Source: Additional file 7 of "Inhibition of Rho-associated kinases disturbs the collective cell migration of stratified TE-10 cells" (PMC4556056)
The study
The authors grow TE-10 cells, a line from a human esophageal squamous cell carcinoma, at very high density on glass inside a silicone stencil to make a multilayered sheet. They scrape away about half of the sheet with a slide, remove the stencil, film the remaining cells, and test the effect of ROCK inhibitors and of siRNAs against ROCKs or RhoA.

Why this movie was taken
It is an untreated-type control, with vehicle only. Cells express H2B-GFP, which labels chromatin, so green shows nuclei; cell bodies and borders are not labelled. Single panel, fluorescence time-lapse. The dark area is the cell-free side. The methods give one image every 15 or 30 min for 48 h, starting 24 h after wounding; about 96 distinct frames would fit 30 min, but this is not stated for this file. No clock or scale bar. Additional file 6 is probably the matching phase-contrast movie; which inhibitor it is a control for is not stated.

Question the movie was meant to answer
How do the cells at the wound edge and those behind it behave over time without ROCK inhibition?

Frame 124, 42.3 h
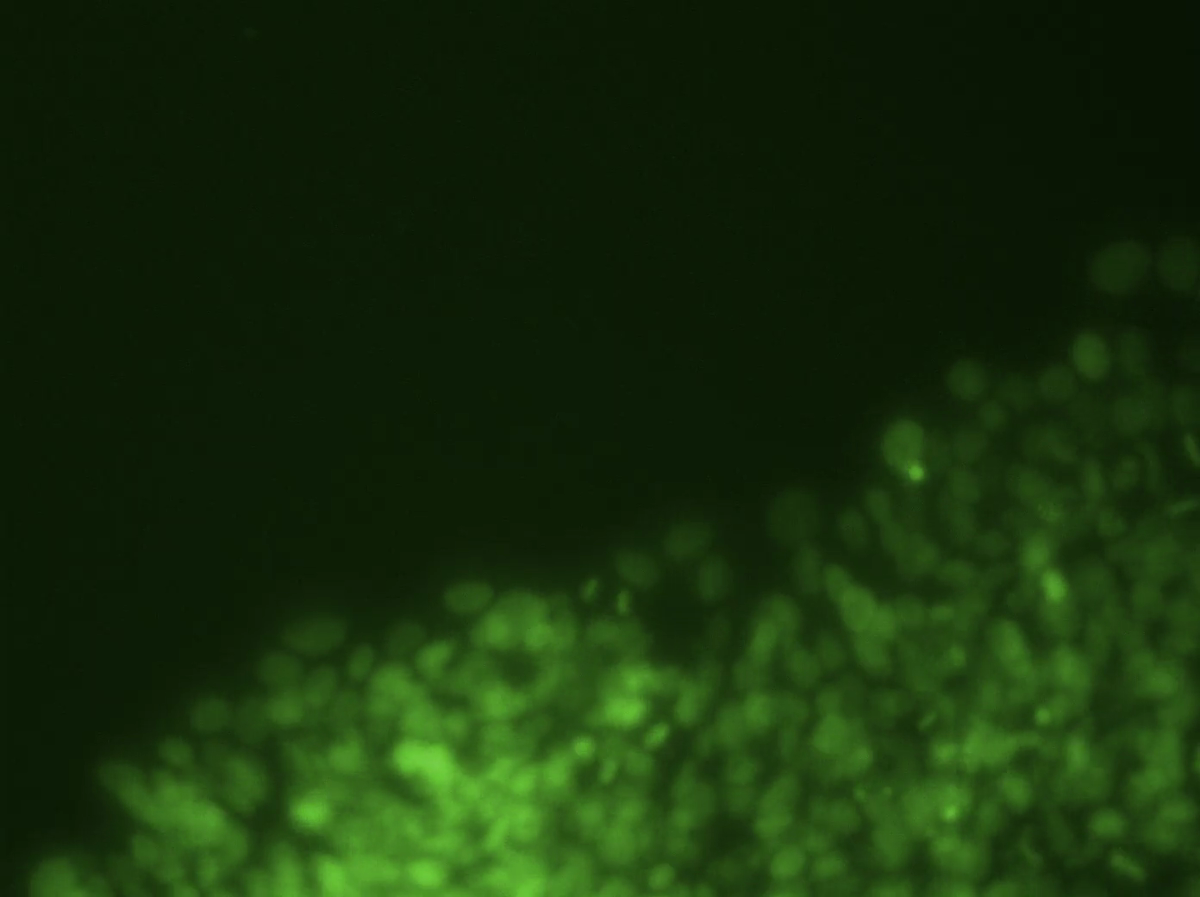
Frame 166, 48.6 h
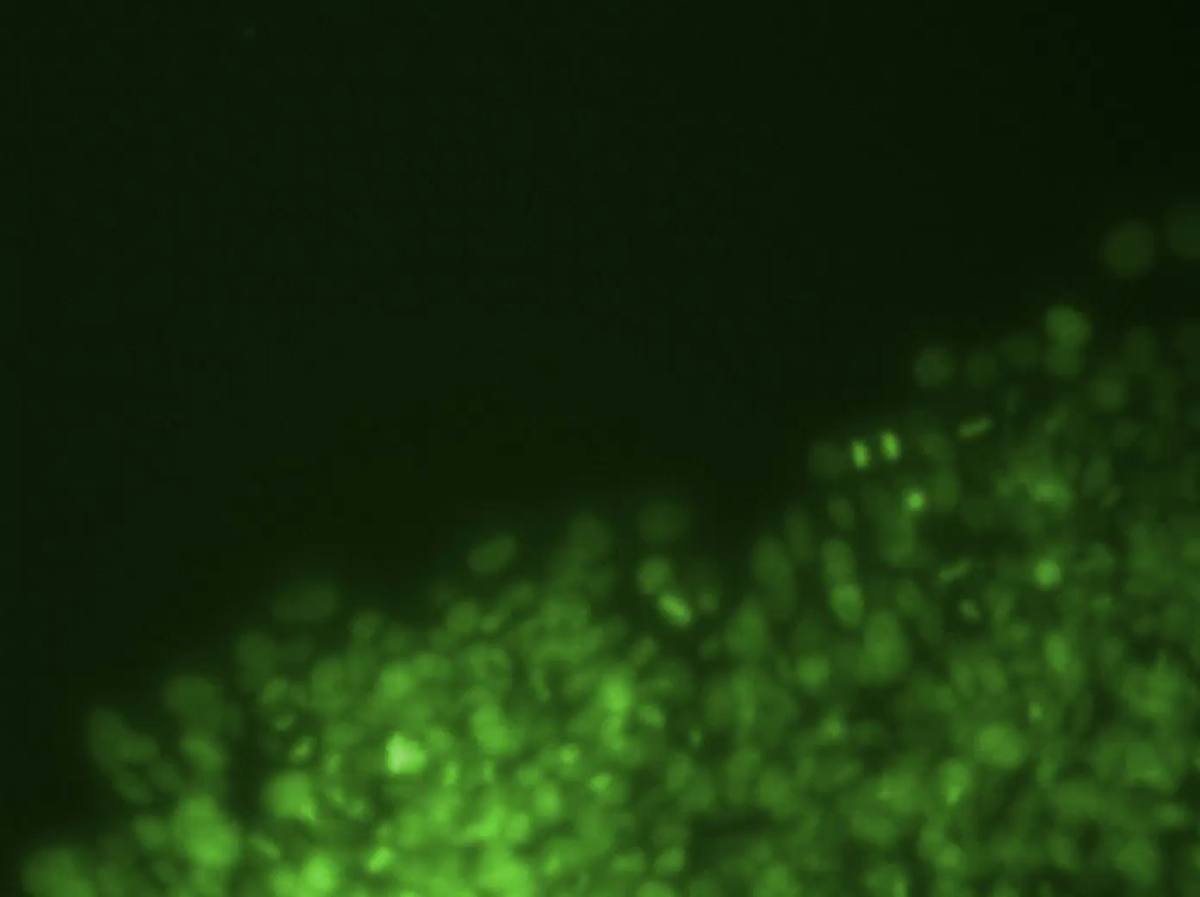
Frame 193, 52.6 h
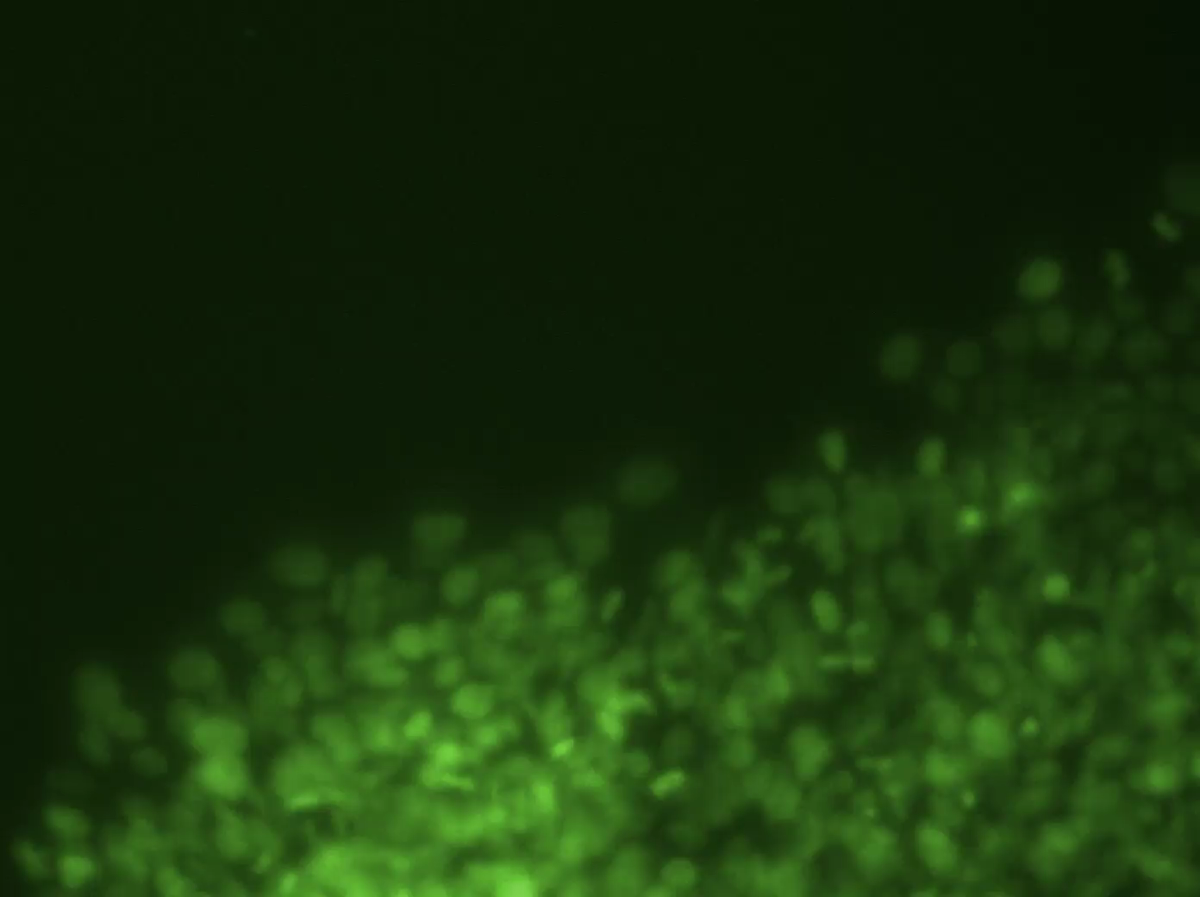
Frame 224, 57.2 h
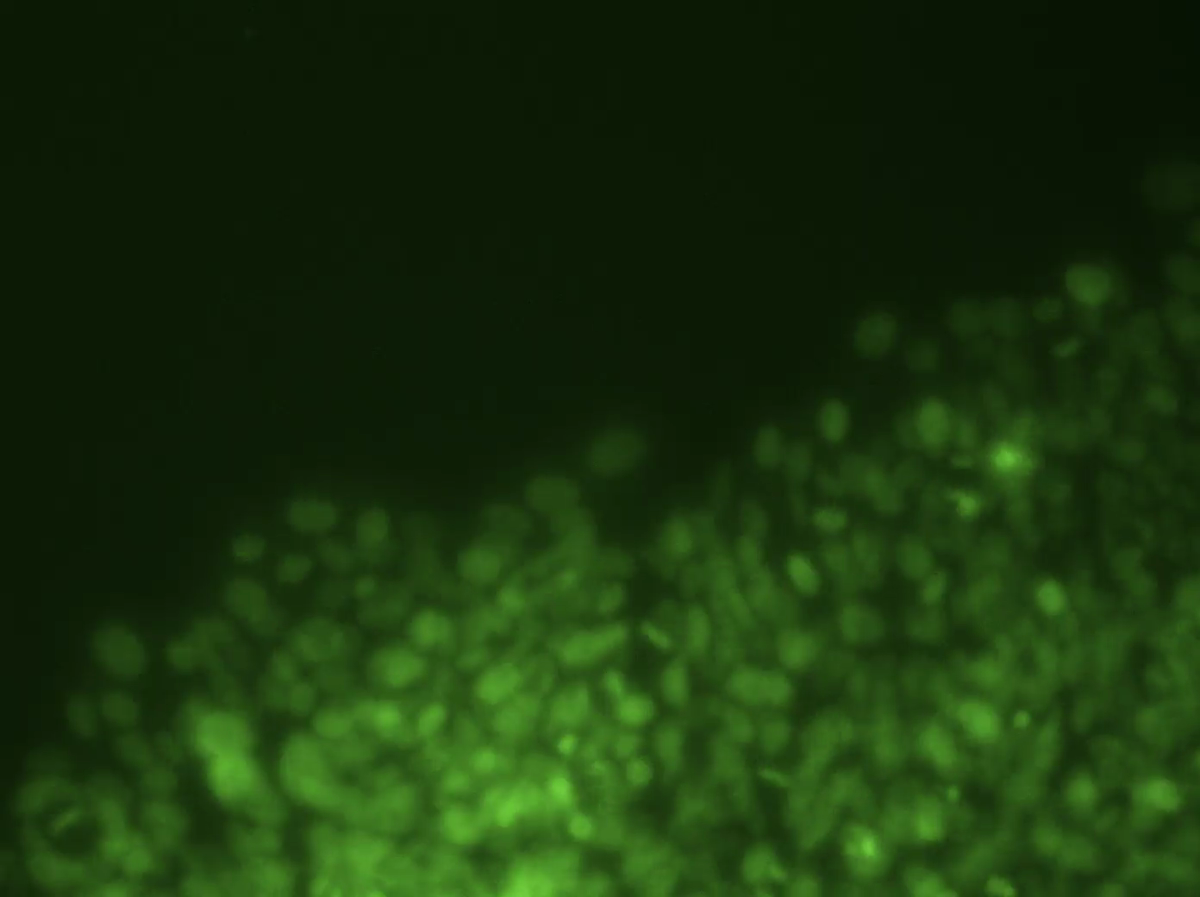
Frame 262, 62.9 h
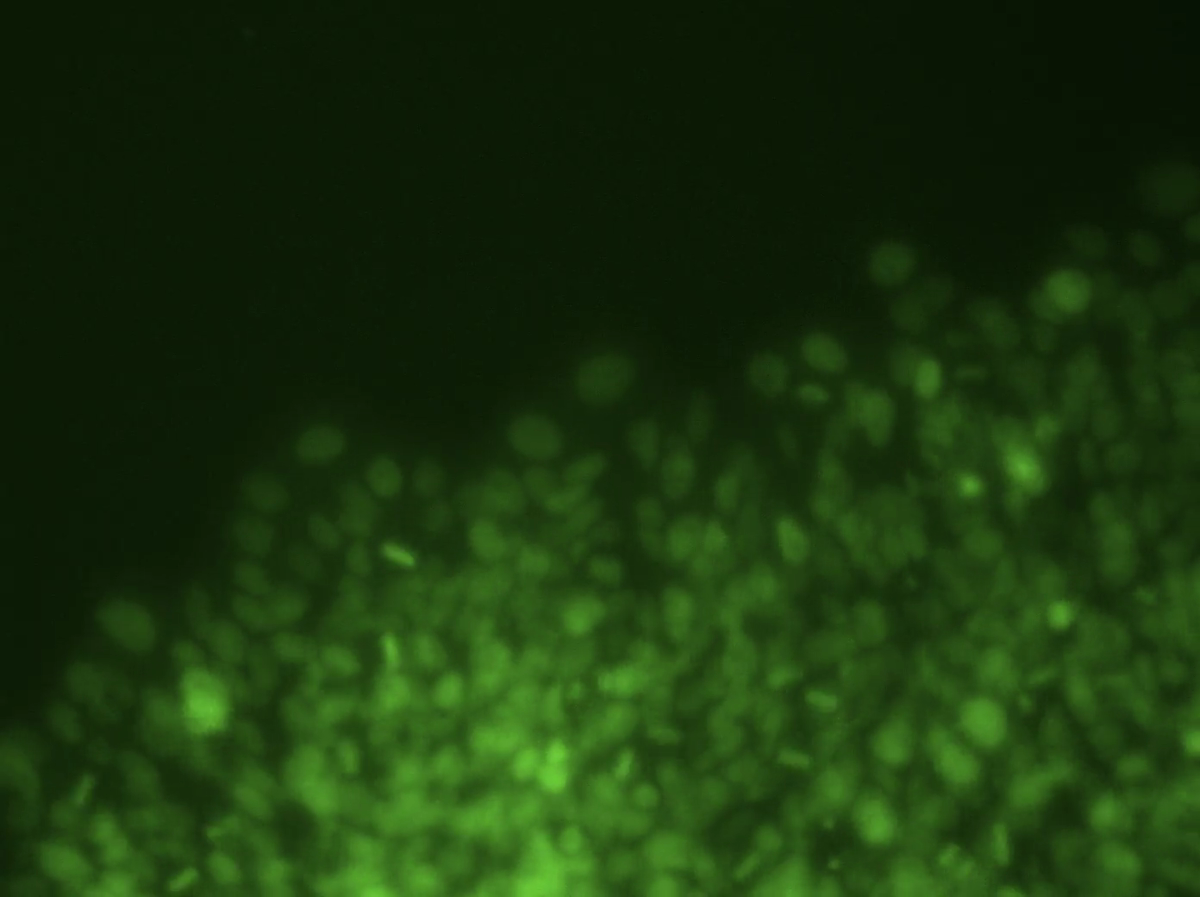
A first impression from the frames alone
Tripolar anaphase in a margin cell that hardly rounds. The frames show a bright three-armed chromatin figure from about 50 to 51.6 h, and three bodies by 52.2 h. Multipolar division is known in carcinomas with extra centrosomes. What is unusual is that it occurs at the migrating edge and, according to the notes on the phase-contrast film, with little rounding. A spread, weakly contractile edge cell might cluster extra spindle poles poorly, which would connect edge spreading to chromosome segregation errors. This is one cell, so the link is inference.

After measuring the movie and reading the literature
A flat edge cell divides into three
At the edge of a migrating sheet of cancer cells, a cell with an unusually large nucleus split its chromosomes into three sets without visibly rounding up, but many neighbours that divided normally into two did not visibly round up either.

First, what is missing: centrosomes and spindles are not labelled, and only three clear tripolar divisions were found in four nuclear films, so no cause can be tested. The test that could be run, whether low rounding is special to the tripolar cell, came out against the reader's idea.

The division itself is real. A margin cell with a very large nucleus (about 61-75 px at half height against a typical 30 px) condenses at frame 172, holds a Y-shaped plate from frame 176 to 186, and by frame 190 has separated into three unequal bodies, which become three nuclei. The Y is the plate before anaphase; it lasts four distinct images, about two hours if they are 30 min apart.

Similar events occur near the margin in file 5 (vehicle) and file 9 (negative-control siRNA). In all three the mother had a giant nucleus or a mass of touching nuclei. File 13, with a ROCK inhibitor, showed none, but too few clear mitoses to mean anything. Enlarged, probably polyploid cells with extra spindle poles are the likely source. That is inference, and other large-nucleus cells divided in two.

The matching phase film shows no halo around this cell, while two others in the same film round strongly. Yet 6 of 8 bipolar divisions that I followed also lacked a bright halo. Those cells were chosen partly for low scores, so this is not a rate, but low rounding is clearly neither rare nor enough to make a division tripolar. My contrast score did not separate the tripolar cells either: one was mid-range among ordinary margin points, and the file 5 case scored above four of nine bipolar cells.

One comparison still favours the idea. A second giant cell here formed three arms, was already rounded, gathered its chromosomes into one plate and divided in two, whereas two flat giant cells went three ways. But a rounded giant cell in file 5 never divided. These few hand-picked cells cannot separate rounding from size, position or pole number.

The paper reports and counts mitosis, including at the leading edge, but I found no mention of multipolar division. The legible spindle in additional file 2 is bipolar. The proposed mechanism is already published with direct tests (PMC5748979), and another study found the opposite effect of RhoA/ROCK inhibition (PMC3208627). What remains is a clean film of a known kind of division in a new setting, of modest interest.

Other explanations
1. Spreading or poor rounding caused the failure to cluster poles (the reader's idea): about 10%. For: 2 of 2 tripolar cells with phase data lack a clear halo; the 1 three-armed cell that was rounded went bipolar. Against: of 8 bipolar divisions followed through separation, 6 show no bright halo (x,y 398,554; 476,538; 554,652 in this movie; 874,481; 646,369; 933,556 in file 5) and 2 do (584,316; 591,453). These 8 were chosen partly for low scores, so 6/8 is not a rate, but it shows that flatness is common and not sufficient. A rounded giant cell in file 5 stayed a compact mass to the end without dividing, so rounding is not sufficient for bipolar success either. The needed test, rounding against outcome in cells with counted centrosomes, cannot be run here.
2. Two overlapping cells: about 3%; one large nucleus precedes and the arms stay joined for about 2 h. No z-stack exists to exclude it fully.
3. Bipolar division plus a lagging mass: about 5%; the smallest body holds about 22% of the signal and forms a nucleus.
4. Codec or repeat artefact: about 1%.
5. Rounding present but hidden by low phase contrast in this corner: about 20%.

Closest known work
Nearest opened: PMC5748979. Same: in epithelial cells with extra centrosomes, E-cadherin lowers cortical contractility, clustering fails and division is multipolar; calyculin A improves clustering. Different: no migrating wound edge, and centrosomes were actually manipulated and tracked. PMC3208627 (opened): tetraploid p53-abnormal cells divide multipolarly in live films; RhoA/ROCK inhibition lowered multipolar mitosis (38% to 20% and 16%), opposite in sign to the reader's idea. PMC4773363 (opened): an incidental one-to-four H2B-GFP division in a carcinoma line, the same kind of observation. Abstracts only: PMC2719800 (multipolar spindles coalesce before anaphase), PMC12121739, PMC2376110. What is left as new: three tripolar divisions in TE-10 control sheets, two with matching phase films.

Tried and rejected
Local phase SD as a rounding score: overlaps with non-selected margin points, so only the visible halo is used. Detector for more tripolar figures by low solidity: mostly overlapping nuclei; small bent figures in file 5 (692,440 and 822,677) could not be called. Daughter fate: crescent nuclei appear around a small cell that divides at frames 224-227, but phase shows no borders, so cytokinesis, refusion or cell-in-cell is undecided. Edge-against-interior rate: not computed, because interior nuclei overlap. The claim that low rounding is unusual was tested and dropped.

